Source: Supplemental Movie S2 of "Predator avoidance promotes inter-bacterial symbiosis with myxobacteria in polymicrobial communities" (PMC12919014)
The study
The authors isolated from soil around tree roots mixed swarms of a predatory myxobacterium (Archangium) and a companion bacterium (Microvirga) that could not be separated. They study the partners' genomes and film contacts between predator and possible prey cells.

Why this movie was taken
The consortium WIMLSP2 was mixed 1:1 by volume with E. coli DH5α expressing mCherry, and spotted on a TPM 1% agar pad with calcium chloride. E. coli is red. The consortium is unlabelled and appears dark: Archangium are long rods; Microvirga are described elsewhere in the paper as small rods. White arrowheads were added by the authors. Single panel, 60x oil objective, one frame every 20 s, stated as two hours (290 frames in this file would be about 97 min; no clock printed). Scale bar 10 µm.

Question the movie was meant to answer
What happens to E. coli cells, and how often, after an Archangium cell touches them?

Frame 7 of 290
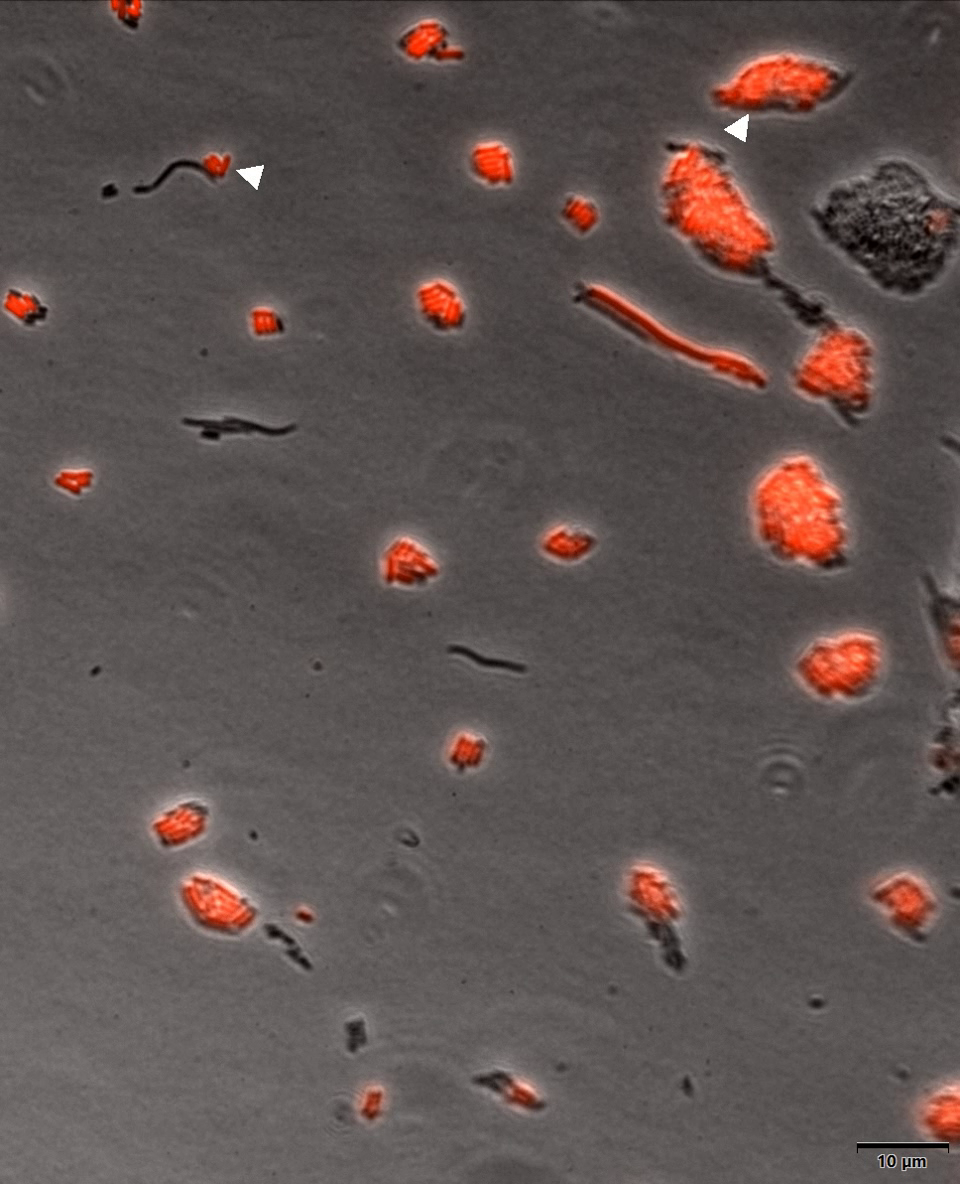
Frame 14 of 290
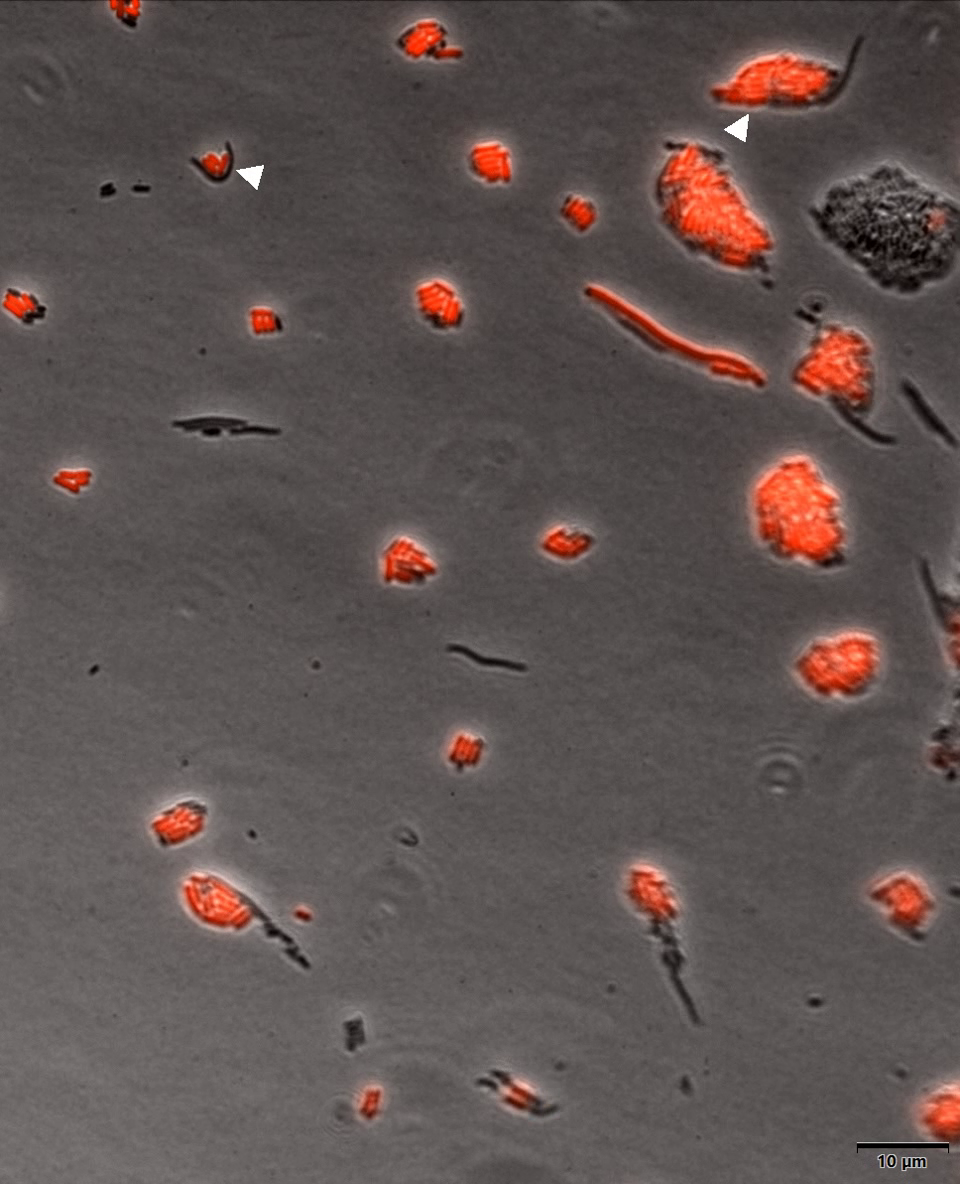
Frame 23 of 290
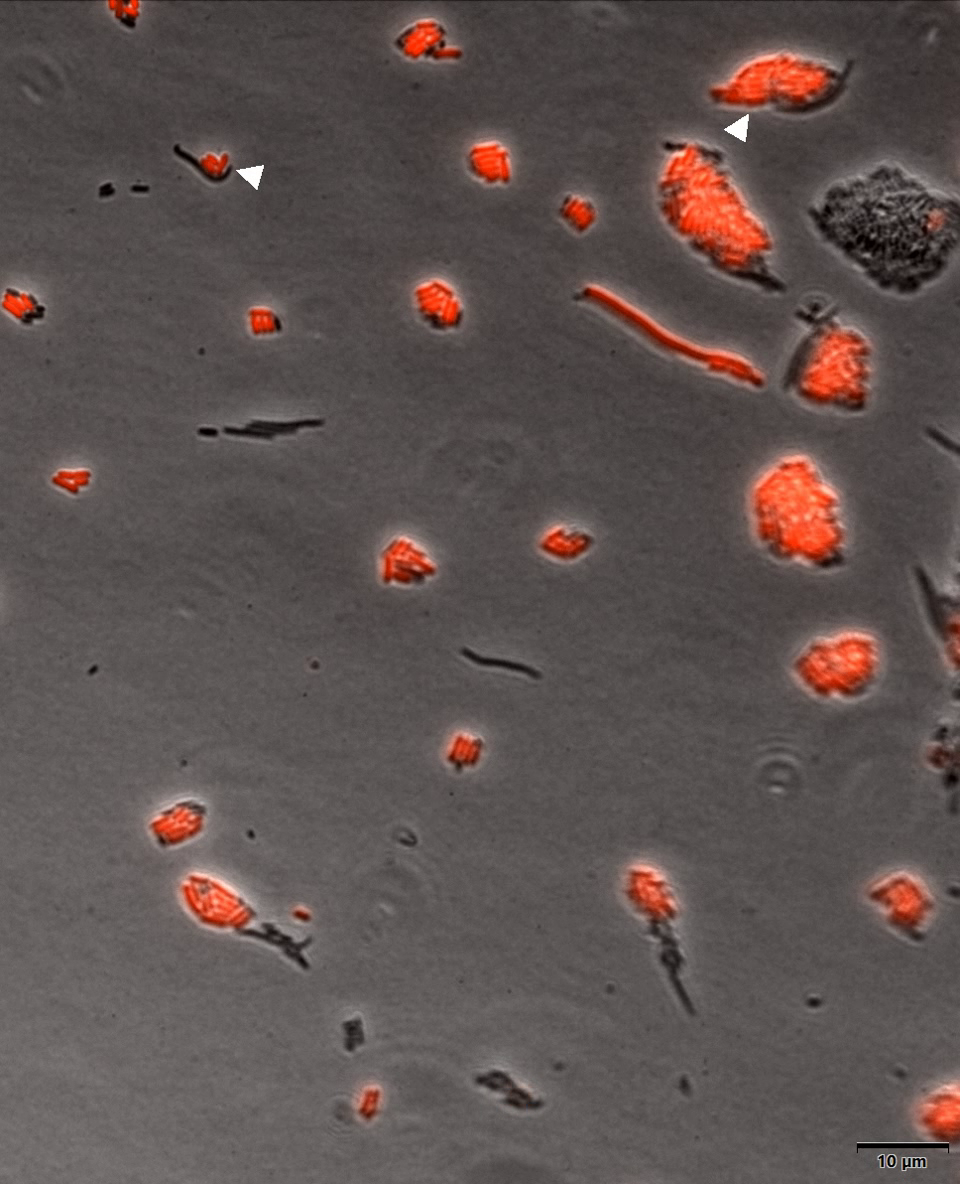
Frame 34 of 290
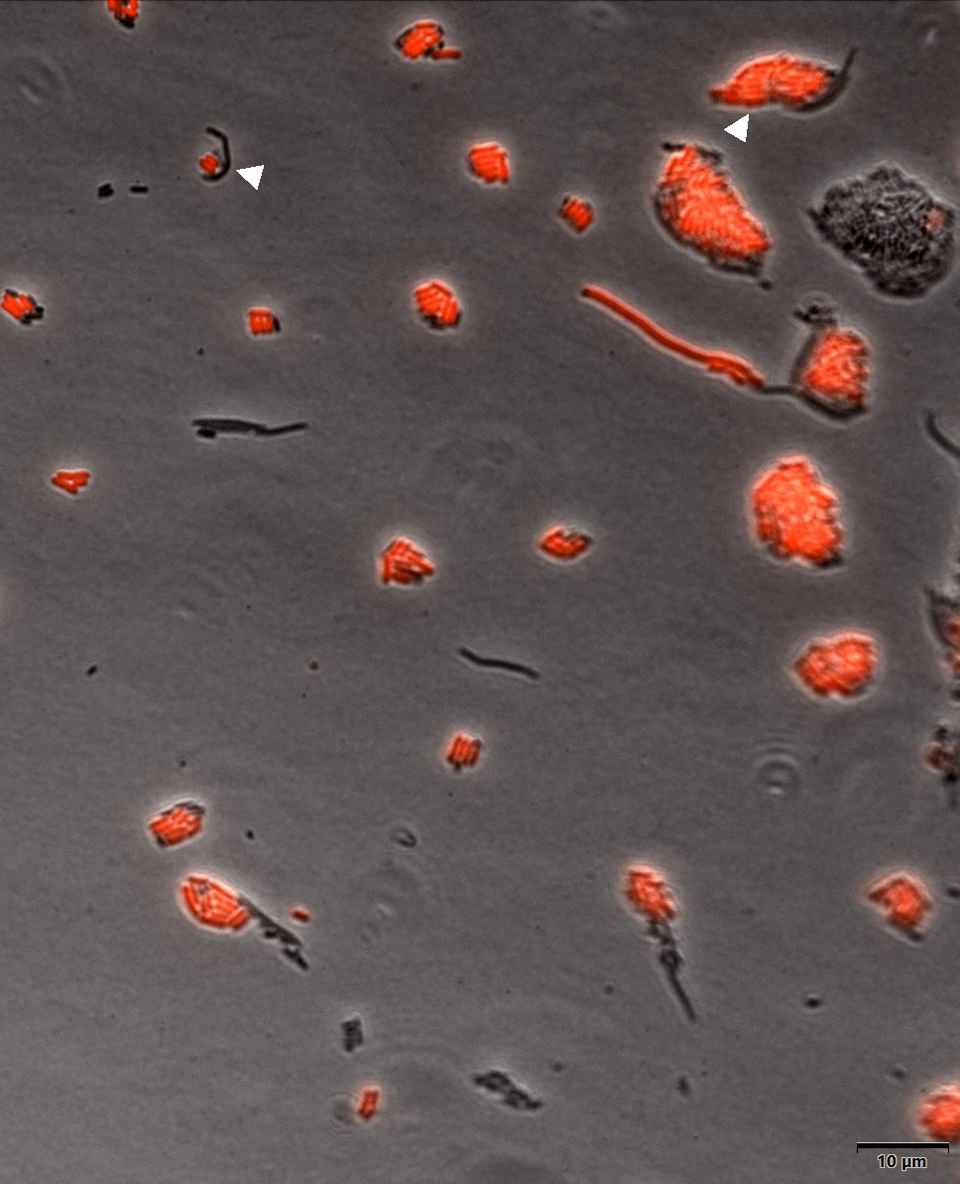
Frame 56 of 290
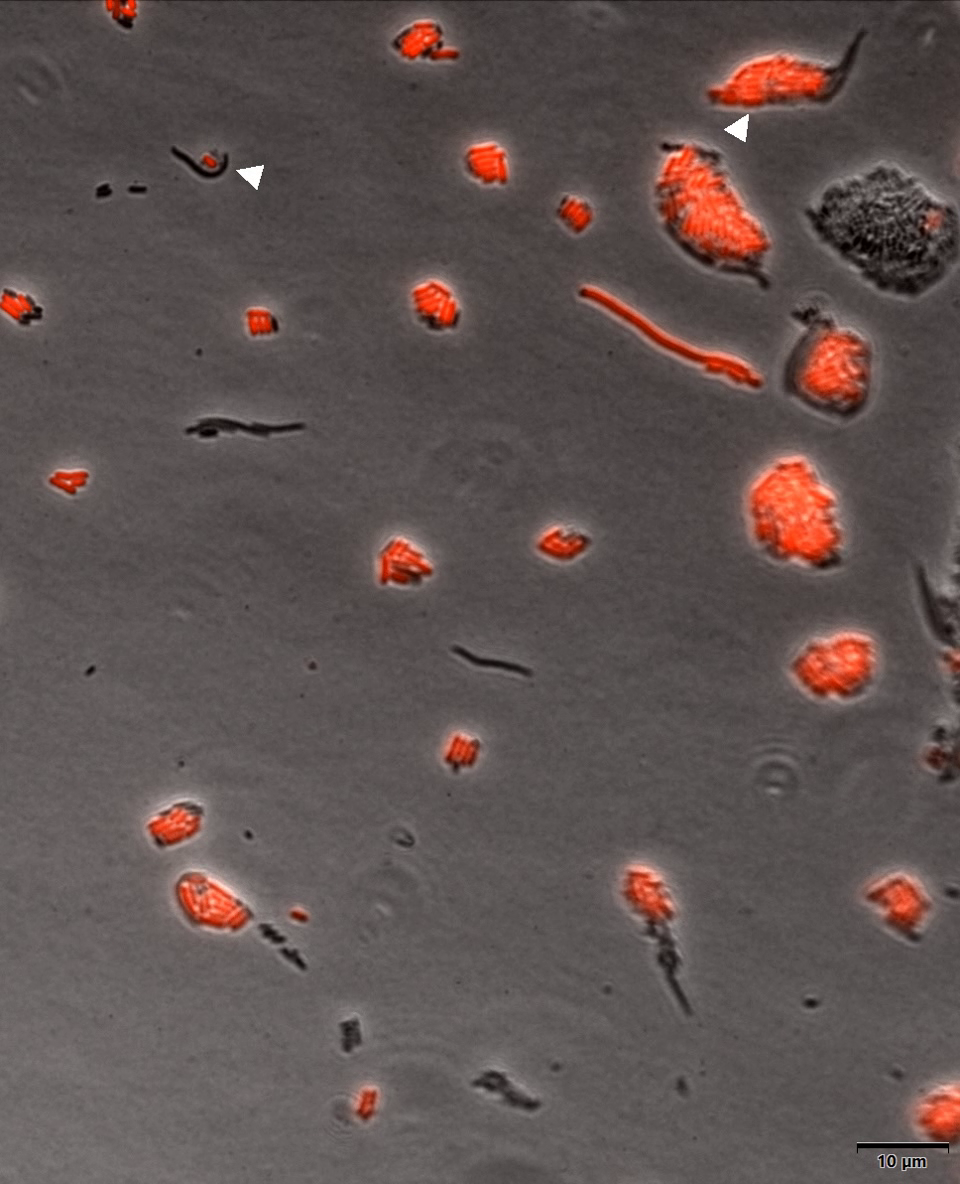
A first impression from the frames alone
One of about three touched prey resists lysis for about 95 min under the same predator. One rod is followed by loss of two cells about 220 s apart, while the third keeps mCherry through about 5,680 s of near-continuous engagement. All three share the predator and medium, so the difference must lie in contact geometry, prey physiology or exhaustion of the predator's killing capacity. The spread argues against a fixed contact timer. The remaining signal is a small spot, so it could also be a damaged cell that retains protein.

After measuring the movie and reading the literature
Two of three encircled prey burst, one remains
One predatory bacterium curls around three E. coli cells; two burst within about ten minutes and the third keeps its shape and red protein to the end of the movie, at first separated from the predator by a visible gap and later apparently touching it.

What cannot be tested comes first: the movie has no viability or permeability marker and follows one predator with three prey, so the reason for survival is open.

The event itself is real. A single unlabelled rod reaches a small E. coli group at frame 6 and bends around it. Red is lost in two single-frame steps, at 400 s and 620 s after first contact. Each removes a cell-sized patch and leaves a ghost. Two of three cells are gone and one rod-shaped object remains. It keeps its area, phase darkness and integrated red for 84 more minutes; its loss of 6% equals that of eight untouched groups (2-8%), although its peak brightness declines somewhat. Loose debris is unlikely; a dead but unlysed cell is possible.

The description of near-continuous engagement needs splitting in time. I calibrated contact on the two victims: in all 29 measured frames before their lysis, no bright gap separated them from the predator (phase 15-41). The survivor was different at first: a brighter gap (above 50) was present in 117 of 143 frames from 38 to 180. In frames 196-290 it looked like the victims, with 84 of 95 frames at 40 or less. A slightly larger distance remains, and focus drift may blur the gap. If the late contact is real, about 28 minutes of it failed to lyse the cell, longer than either victim took. Geometry can therefore explain the early survival but probably not all of it.

Two further results go against geometry as a rule. In other groups of this movie the lost patch was nearer a predator than the retained cells in only 10 of 17 measurable events, with imperfect predator masks; 14 of 17 were nearer the clump edge. In Movie S4 a last E. coli survives 49 minutes while M. xanthus is within 0.35 um in 89 of 148 frames, often lengthwise.

The plainest account is that killing by contact often fails. The source paper already says so: 28% of contacts are lethal within ten minutes, and Figure 6B shows this same group with one red cell left at 10 min. The nearest earlier paper reports about 26% lethal contacts for M. xanthus with abrupt loss of label. What is left is a longer record of one survivor, 1 of 3, with its distance measured. It does not establish resistance, shelter or predator exhaustion. Survival curves against measured contact over many first contacts, with a viability dye, would decide.

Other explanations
(1) Contact geometry, the inner cell out of reach (about 30%). For: before the second lysis the survivor's gap was 0.88 um against 0.20 um for victim 2 (20 frames each), and 117 of 143 frames from 38 to 180 show a standoff. Against: 84 of 95 late frames look like contact without lysis; S4's survivor is touched; and in other groups the lost patch lay nearer a predator than the retained cells in only 10 of 17 measurable loss events, no better than chance, though 14 of 17 lay nearer the clump edge (predator masks there are unreliable, 10 events not measurable). (2) Less susceptible prey state (about 12%): fits late contact, untested. (3) Predator exhausted or no longer attacking (about 5%): one predator, untested. (4) Dead but unlysed cell or debris (about 3%): debris is disfavoured by stable shape, phase and red; a dead, unlysed cell is not excluded. A fixed contact timer: two deaths cannot exclude it for each cell's own contact; the survivor's late contact argues against it, if that contact is real.

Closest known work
Nearest: PMC8460266 (opened): M. xanthus kills E. coli by contact, fluorescence is stable for 5 min then lost instantaneously, and about 26% of wild-type contacts lead to lysis. Same: abrupt loss after minutes, mostly non-lethal contacts. Differs: predator species; no long follow-up of a survivor in the passages read. PMC7274471 (opened): corpse barriers limit T6SS killing; different weapon and species. PMC13293253 (opened): published version of the source, same rates. PMC12075869: search result only. Zhang et al. 2020b is cited in PMC8460266; not returned by my search. Left as new: only an 84 min follow-up of one survivor with its gap measured.

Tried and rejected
Debris: disfavoured by stable size, phase and integrated red. Bleaching as cause of the two losses: rejected (8 untouched groups keep 92-98%). Duplicate frames: none consecutive. First gap measure (predator mask green<30) gave zero or near-zero gaps, including 0-0.22 um for the survivor before frame 37, because dark prey joined the mask; replaced. Axis distance for cell 1 (1.33 um) discarded: mask artefact. My earlier preference for geometry was lowered after calibration and the 10 of 17 result. "Near-continuous engagement" rejected as a statement about direct contact before about frame 180.

